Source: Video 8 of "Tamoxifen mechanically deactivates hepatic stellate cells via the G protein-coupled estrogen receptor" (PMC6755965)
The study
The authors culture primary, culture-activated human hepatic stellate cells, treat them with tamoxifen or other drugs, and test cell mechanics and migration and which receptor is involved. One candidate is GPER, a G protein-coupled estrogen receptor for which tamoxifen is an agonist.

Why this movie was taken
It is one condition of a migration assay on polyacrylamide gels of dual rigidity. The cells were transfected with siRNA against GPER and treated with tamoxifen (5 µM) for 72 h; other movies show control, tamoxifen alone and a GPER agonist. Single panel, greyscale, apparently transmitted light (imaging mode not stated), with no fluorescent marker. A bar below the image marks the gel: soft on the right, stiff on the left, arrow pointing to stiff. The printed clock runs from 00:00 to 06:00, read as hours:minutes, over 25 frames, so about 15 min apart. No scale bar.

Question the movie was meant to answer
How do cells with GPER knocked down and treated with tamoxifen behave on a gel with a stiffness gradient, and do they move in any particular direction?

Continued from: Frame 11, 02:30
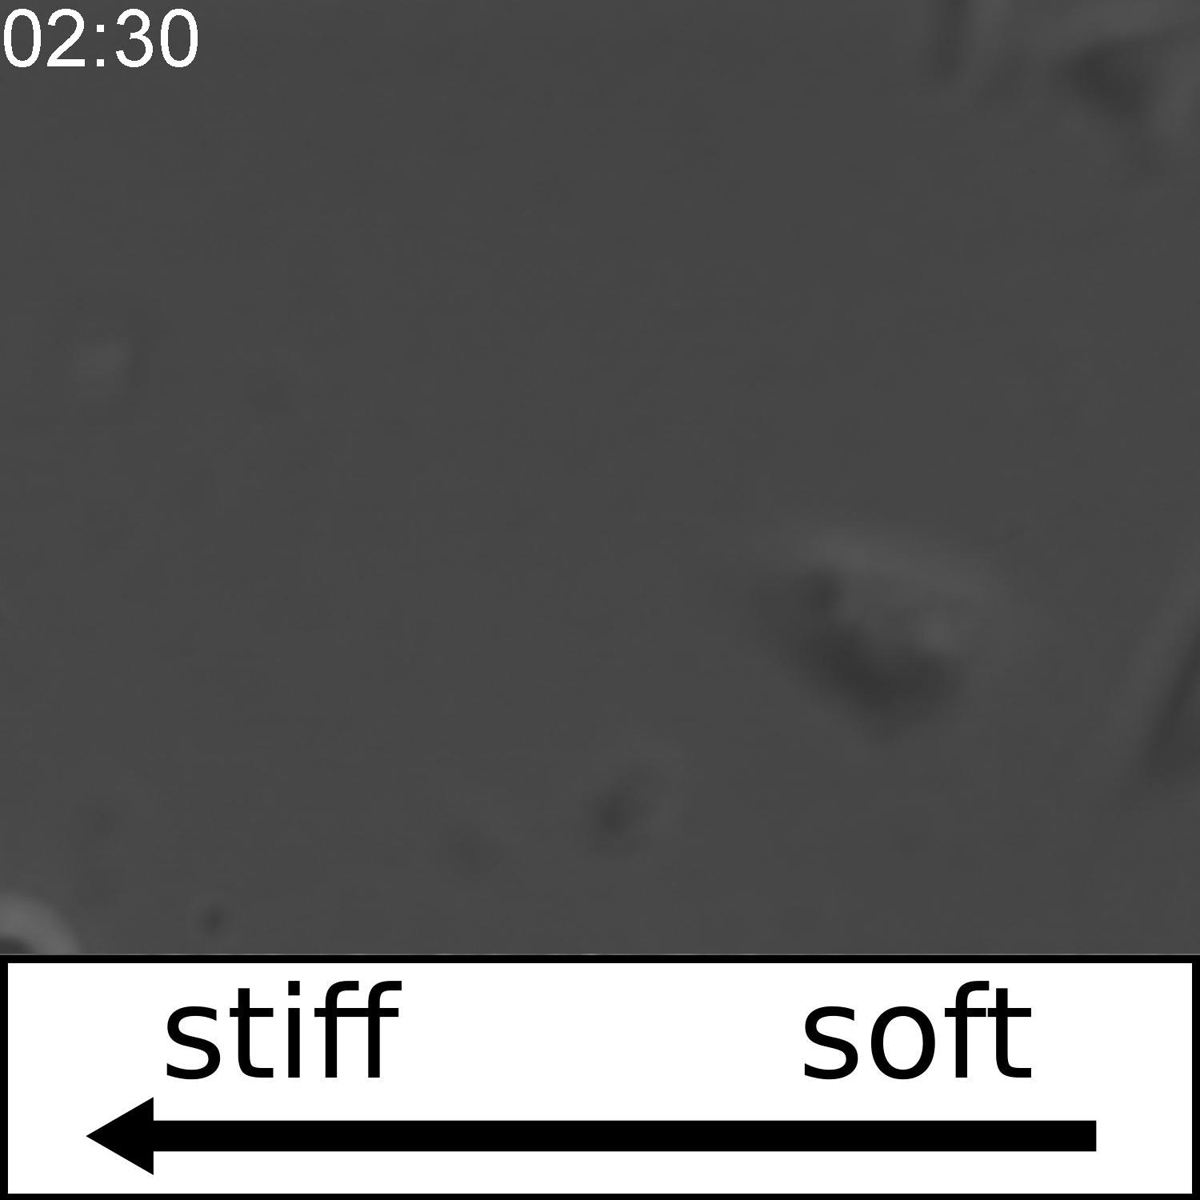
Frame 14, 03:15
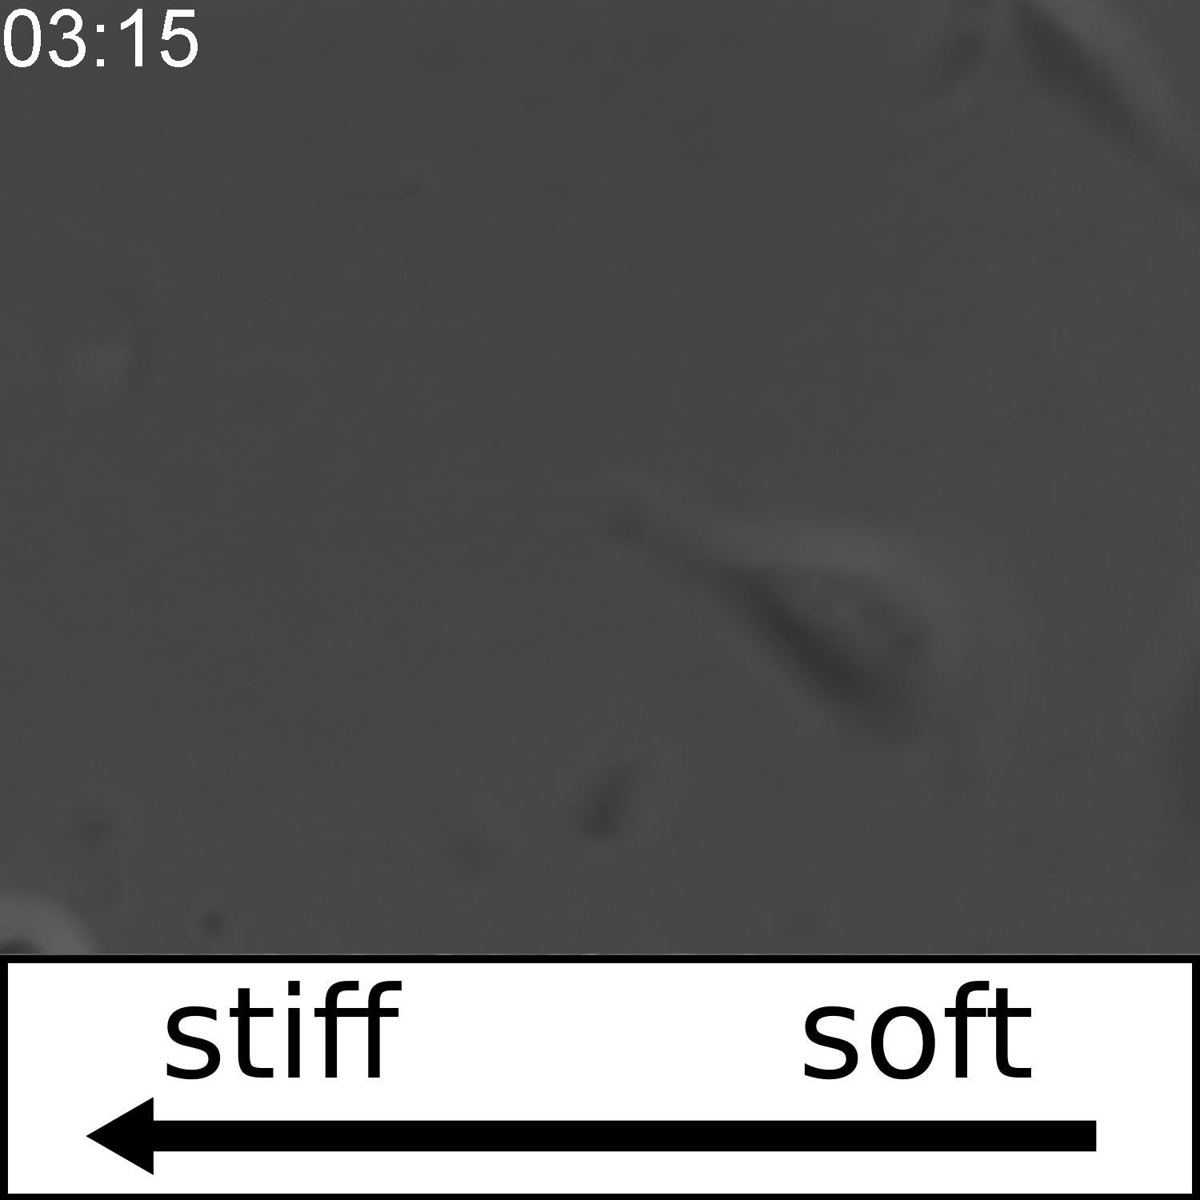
The central cell has repolarised toward stiff gel, and this time its rear is starting to follow. A process regrew from the corner where the last one collapsed: faint at 02:45, longer at 03:00, a distinct tapering arm by 03:15. Improving focus helps reveal it, but its tip advances step by step. The soft-facing edge meanwhile drew in by roughly a third of a rounded-cell diameter, giving a teardrop shape, while the granular, probably nuclear, centre moved less. Front adhesions are probably now holding long enough for actomyosin to pull on the rear. The 02:30 collapse therefore looks like one failed cycle of probing, and durotaxis regains some support, though the body itself has barely advanced.

The neighbours disagree. The soft-edge cell's margin has withdrawn toward softer gel, almost out of view. The angular cell in the upper soft corner has narrowed since 02:45 into an oblique spindle, so it has gone from spreading to elongating without clearly moving up the gradient. The compact object that settled at 02:00 has not spread or moved, which fits debris better than an attached cell.

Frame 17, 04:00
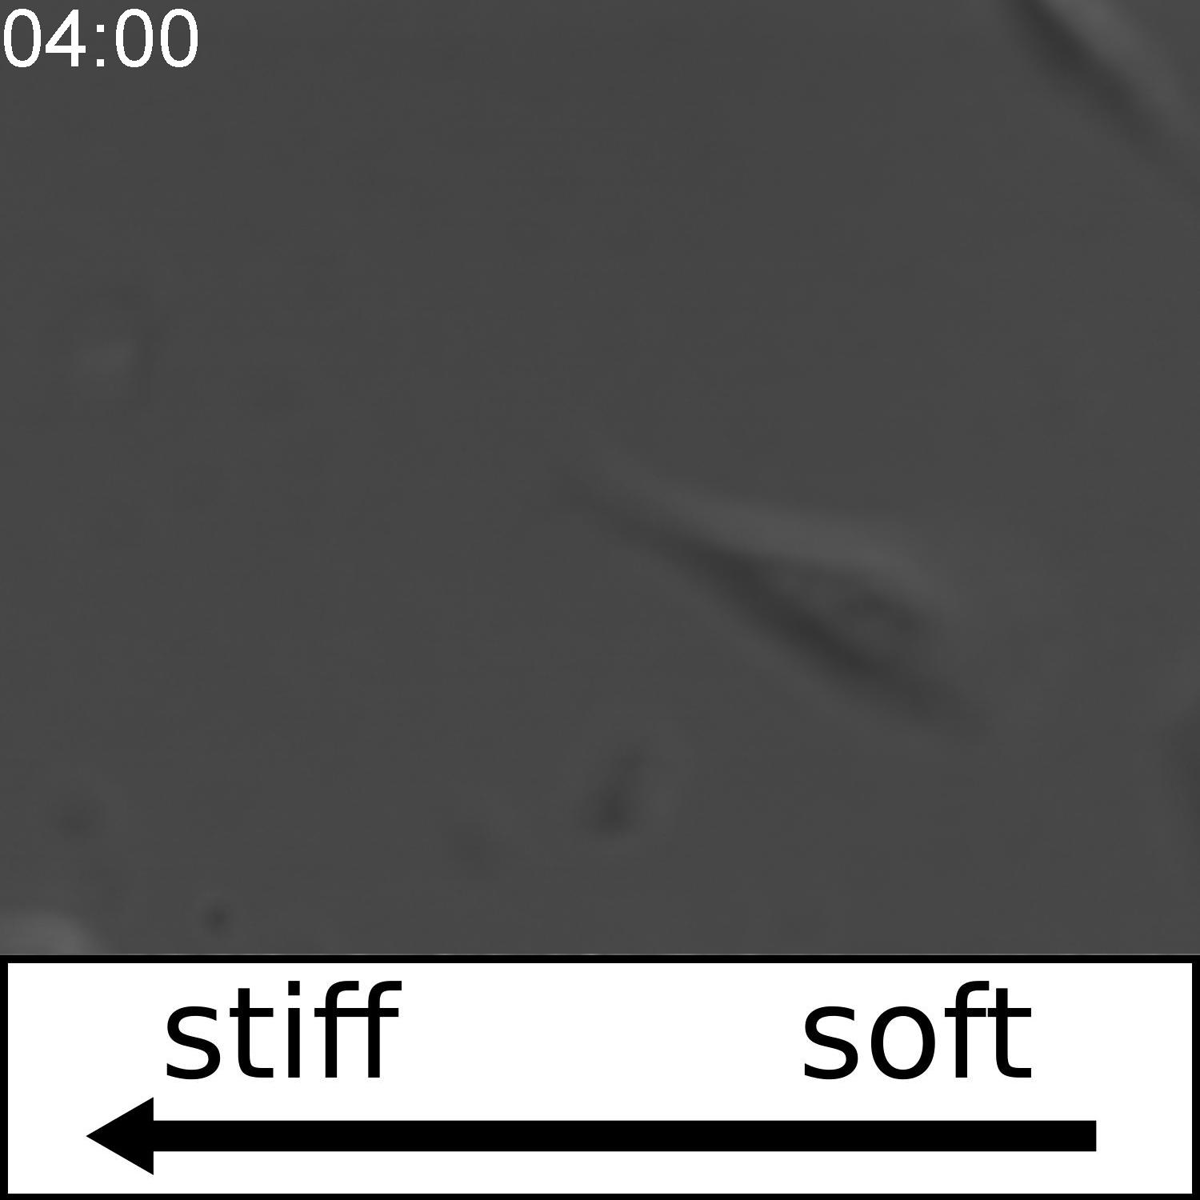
The central cell is stretching into a spindle along its oblique axis rather than crawling. Its stiff-facing process lengthens until 03:45 and then holds, so the front adhesions have outlasted those of the process that collapsed by 02:15. The body narrows, but its granular centre, probably the nuclear region, stays nearly in place, so the front's pull is being taken up as elongation.

The rear explains part of this. By 03:45 the cell put out a thin, curved process from its lower, soft-facing end, and by 04:00 had withdrawn it to a short, pointed tail. Brief probing on soft gel with weak adhesion would look like this, as would a trailing fibre coming loose. Front and rear are probably pulling against each other. A lasting stiff-facing process beside a short-lived soft-facing one fits rigidity sensing, but without net movement durotaxis remains unproven.

The upper soft-corner cell still had a short spur on its stiff-facing side at 03:45 and lost it by 04:00, so it shows no matching bias.

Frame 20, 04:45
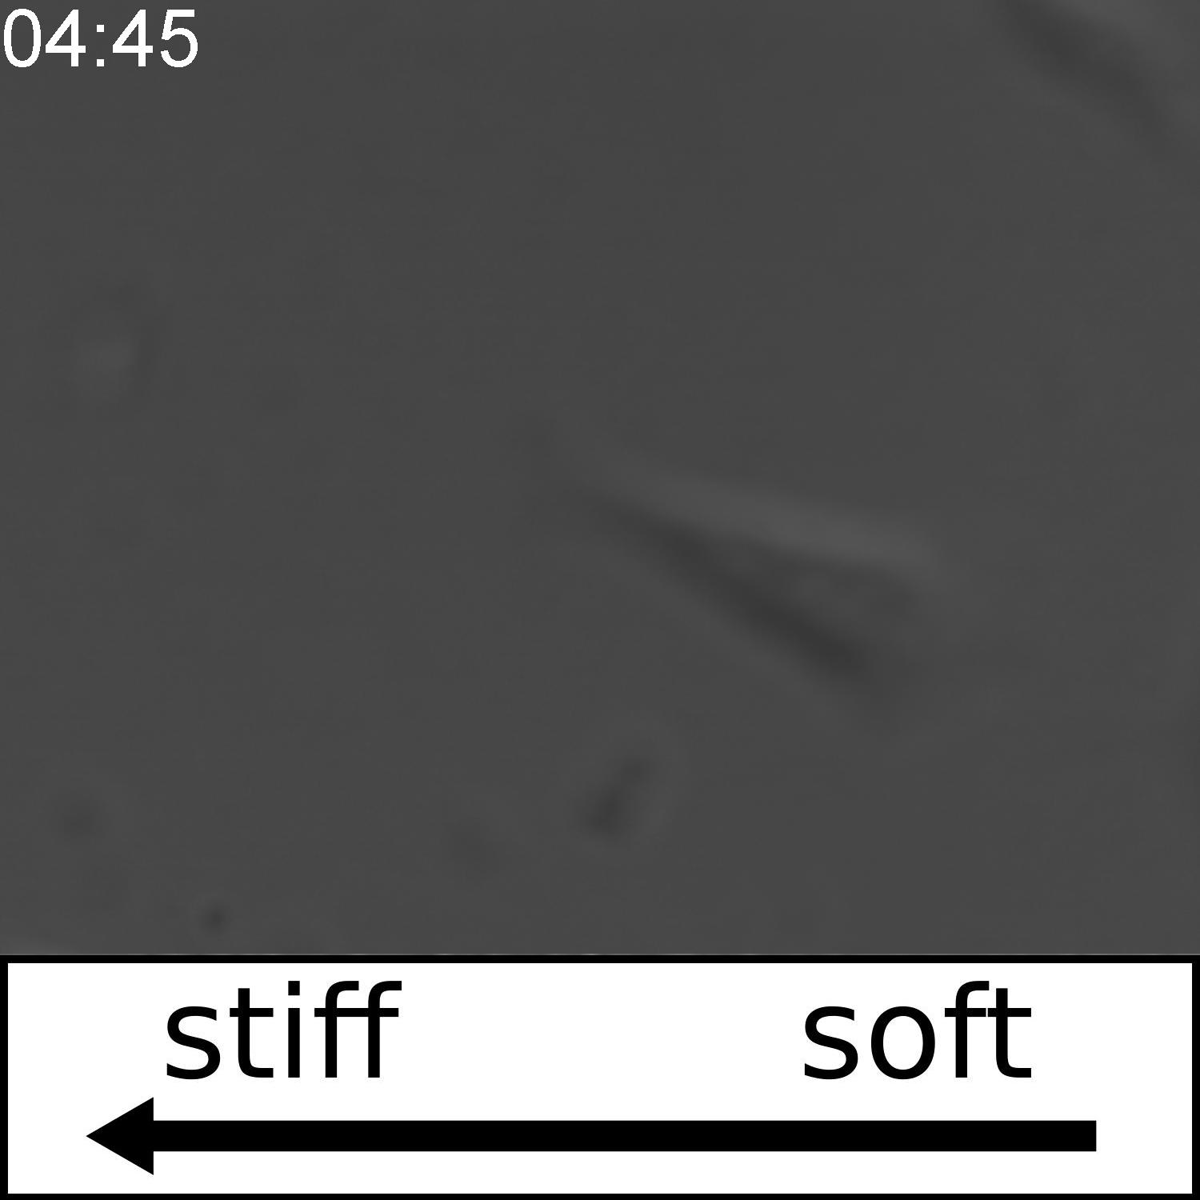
The central cell now completes the step missing at 04:00: its rear lets go and its body moves toward stiff gel. The pointed soft-facing tail blunts by 04:15, then draws in through 04:30 and 04:45, leaving a wedge with a short, broad rear. The granular, probably nuclear, region also shifts up the gradient by about a quarter of a rounded-cell diameter, while the compact debris on the gel stays put, so this is not stage drift. The stiff-facing tip largely holds its place, with perhaps a faint extension beyond it at 04:45. Probably the front adhesions bear the load while actomyosin contraction breaks the weaker rear ones and pulls the nucleus forward.

Durotaxis gains its strongest support so far, as traction at the stiff-facing end has now yielded displacement. The movement is still under a cell length, and chance polarity could give the same result. The upper soft-corner spindle keeps its oblique axis without advancing, and the stiff-side corner cell has slipped out of view, so neither supports a shared direction.

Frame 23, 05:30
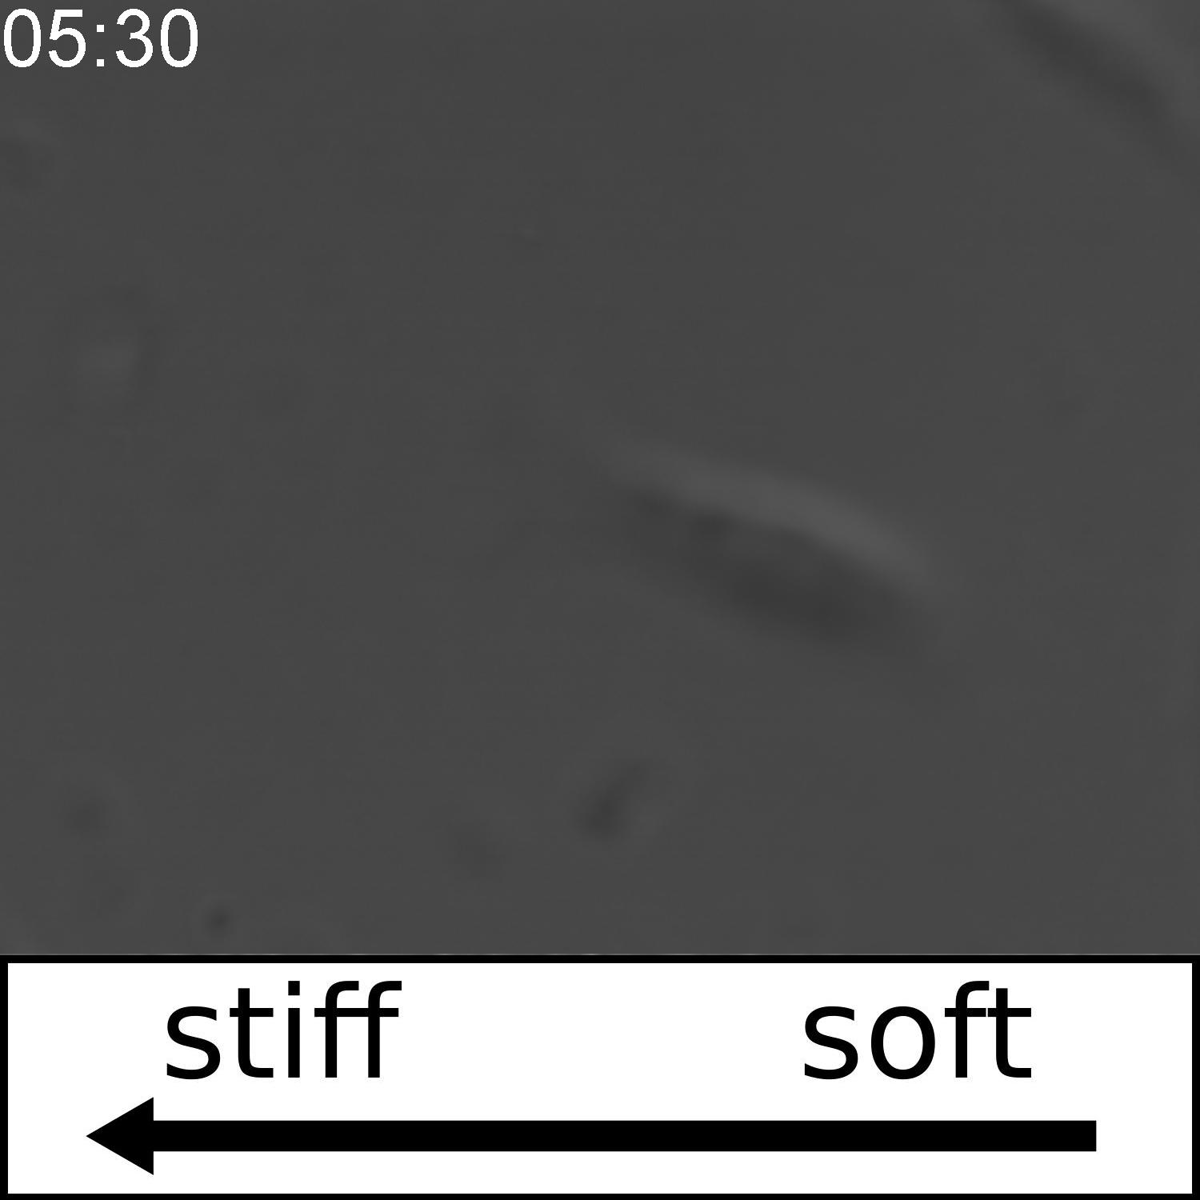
The central cell is moving its contents up the gradient more than its outline. Its granular, probably nuclear, region shifts modestly toward the stiff-facing end by 05:15, then nearly stops, while the debris on the gel barely moves. The narrow front broadens as cytoplasm fills it, and the lower rear corner draws in toward the cell's axis, turning the wedge into a blunter spindle. Contraction at the rear, with forward pull on the nucleus, probably drives this.

The soft-facing end stays close to where it was, and no clear new front appears: a faint line still reaches beyond the stiff-facing tip, but softer focus hides its limit. The cell may be waiting for new front adhesions before another step, or the front may be starting to slacken. The step noted at 04:45 has thus continued internally without a clear gain in ground.

The upper soft-corner cell remains an oblique spindle with no clear advance, so a shared stiffness bias is still not shown.

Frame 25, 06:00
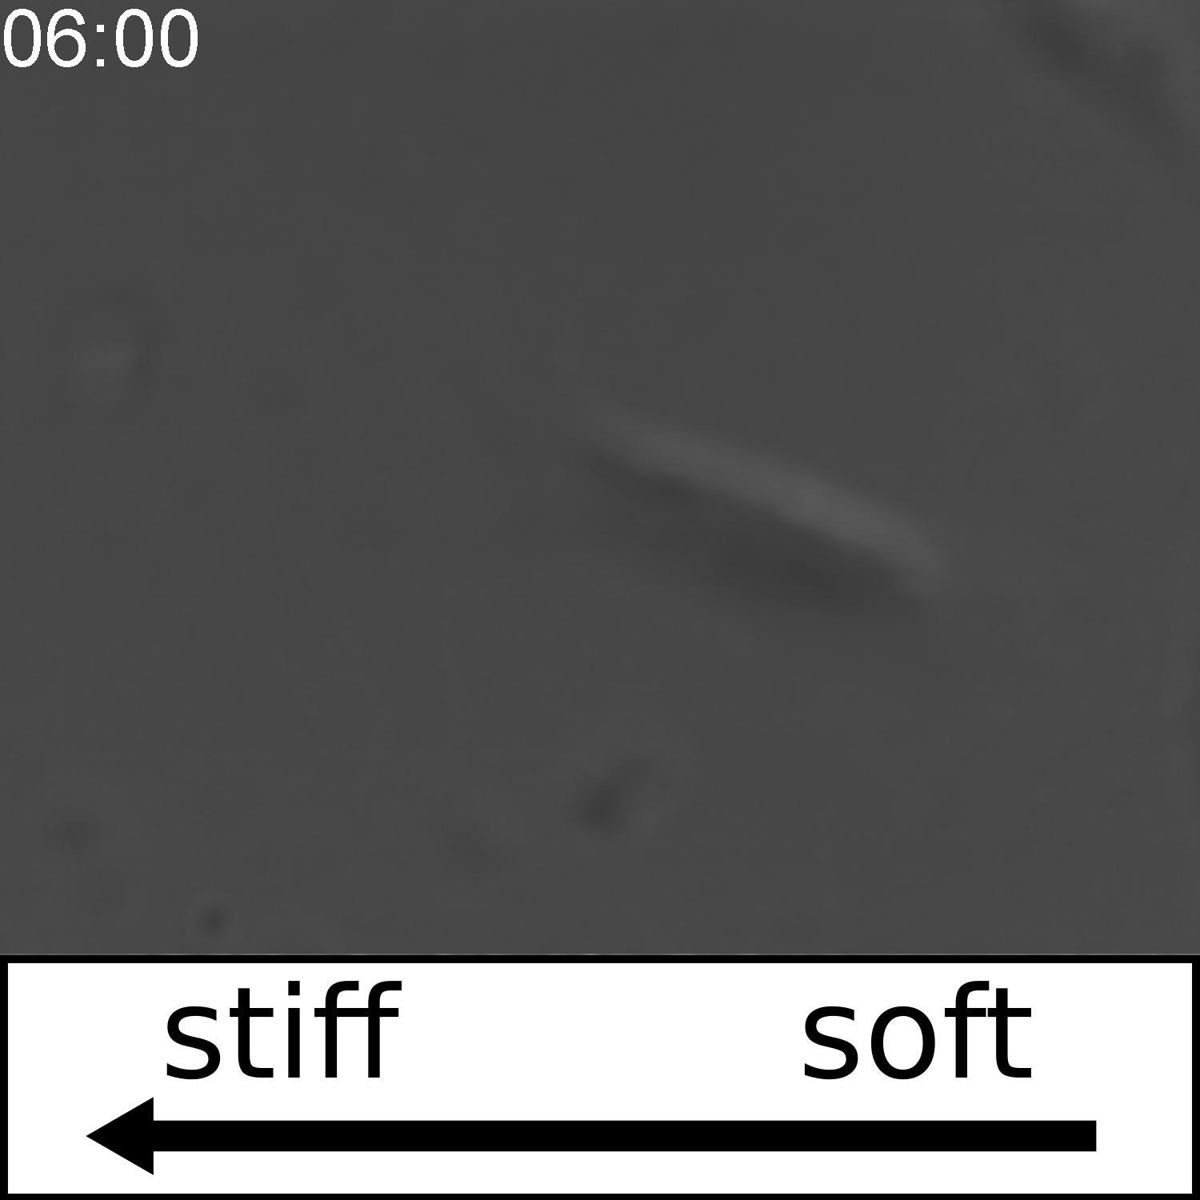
The central cell ends the recording stretched and apparently still anchored at both ends, rather than taking another step. Its lower flank draws in through 05:45 and 06:00, its body slims into a straighter spindle, and its stiff-facing end reaches slightly farther, so the front slackening suggested at 05:30 looks less likely. The soft-facing end does not follow; it holds its place within the blur. Actomyosin bundles along the long axis are probably tightening between end adhesions and narrowing the cell sideways, so its centre shifts more across the gradient than up it. Softer focus blurs the granular region, leaving the nucleus's movement unclear.

The upper soft-corner cell looks broader and less regular, without a visible advance.

Over six hours, the central cell repeatedly polarised toward stiff gel but gained only modest ground: its centre lies a little under one rounded-cell diameter up the gradient from its start. It therefore still protrudes and contracts despite tamoxifen, as GPER-dependent inhibition would predict, but one oriented cell cannot by itself establish durotaxis or rescue.

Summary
Hepatic stellate cells sense rigidity by gripping the gel through integrins and pulling with actomyosin; in other cells, firmer resistance strengthens adhesions and biases protrusion. The central cell was round at 00:00, spread a sheet on all sides by 01:00, and polarised obliquely toward stiff gel by 01:45. It collapsed to a compact body by 02:15–02:30, probably because adhesions failed under contraction. A second stiff-facing process grew from 02:45 and held, and the rear drew in by 04:45. By 06:00 the cell was a slim spindle whose soft-facing end had stopped following.

Its centre moved a little under one rounded-cell diameter toward stiff gel while fixed marks stayed put. Its final rear lies near the original soft-facing edge, so much of that shift is elongation.

The small cell in the upper soft corner also spread, becoming broad and angular by 02:00–02:30 and an oblique spindle by 03:15, but did not clearly advance. A compact, motionless object that appeared at 02:00 is probably debris.

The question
The movie answers this partly. A cell exposed to tamoxifen and GPER siRNA attaches, spreads, contracts and twice extends toward stiff gel (01:45–02:00 and 02:45–04:00). Its body follows modestly by 04:45, but 06:00 shows elongation more than whole-cell travel. The direction is oblique, up the gradient and across it.

The companion movies make this more telling. With tamoxifen alone for 72 h, two cells stayed or became compact and round and ended within about a tenth of a cell diameter of their starting positions along the gradient. With the GPER agonist G1, a cell remained a ragged disc and ended slightly toward the soft side. The 72 h control cell spread, sent out arms, compacted by 02:30 and then moved roughly two cell diameters toward stiff gel. The knockdown cell resembles this control in spreading, arm formation and direction, but travels less than half as far. This fits at least partial rescue, as expected if tamoxifen acts through GPER; in pancreatic stellate cells, GPER siRNA likewise stopped tamoxifen from lowering active myosin [PMC6322386]. With one or two cells per condition, durotaxis and rescue are suggested, not established. Many tracked cells and evidence of knockdown are still needed.

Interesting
First, the second process regrew from the corner where the first collapsed. The cortex may keep a polarity memory, through residual adhesions or local Rac activity, or the gradient may simply reselect that side. In other work, high RhoA activity precedes retraction and Rac1 activity rises before protrusion [PMC8942371]. I am fairly sure of the regrowth, unsure of the cause. Imaging paxillin and a Rac sensor through collapse, on graded and uniform gels, would test it.

Second, the central cell and upper-corner spindle lie roughly parallel at 04:45, both oblique to the arrow. The local gradient may be tilted, or the cells may follow gel strain or texture. With two cells, confidence is low. Stiffness mapping by atomic force microscopy and axis measurements across many cells would help.

Third, the control cell also passed through a many-armed stage and a compact one before it travelled, so collapse may be a normal step in choosing a front rather than a sign of residual drug effect. What differs is what follows: the control body advances, while the knockdown cell's rear draws in once, by 04:45, and then holds. Rear release may limit its migration, perhaps because contractility is only partly preserved. I am moderately sure of the movement, as blur affects the margin, and unsure of the cause. Traction microscopy with graded myosin inhibition, compared across conditions, could test this.

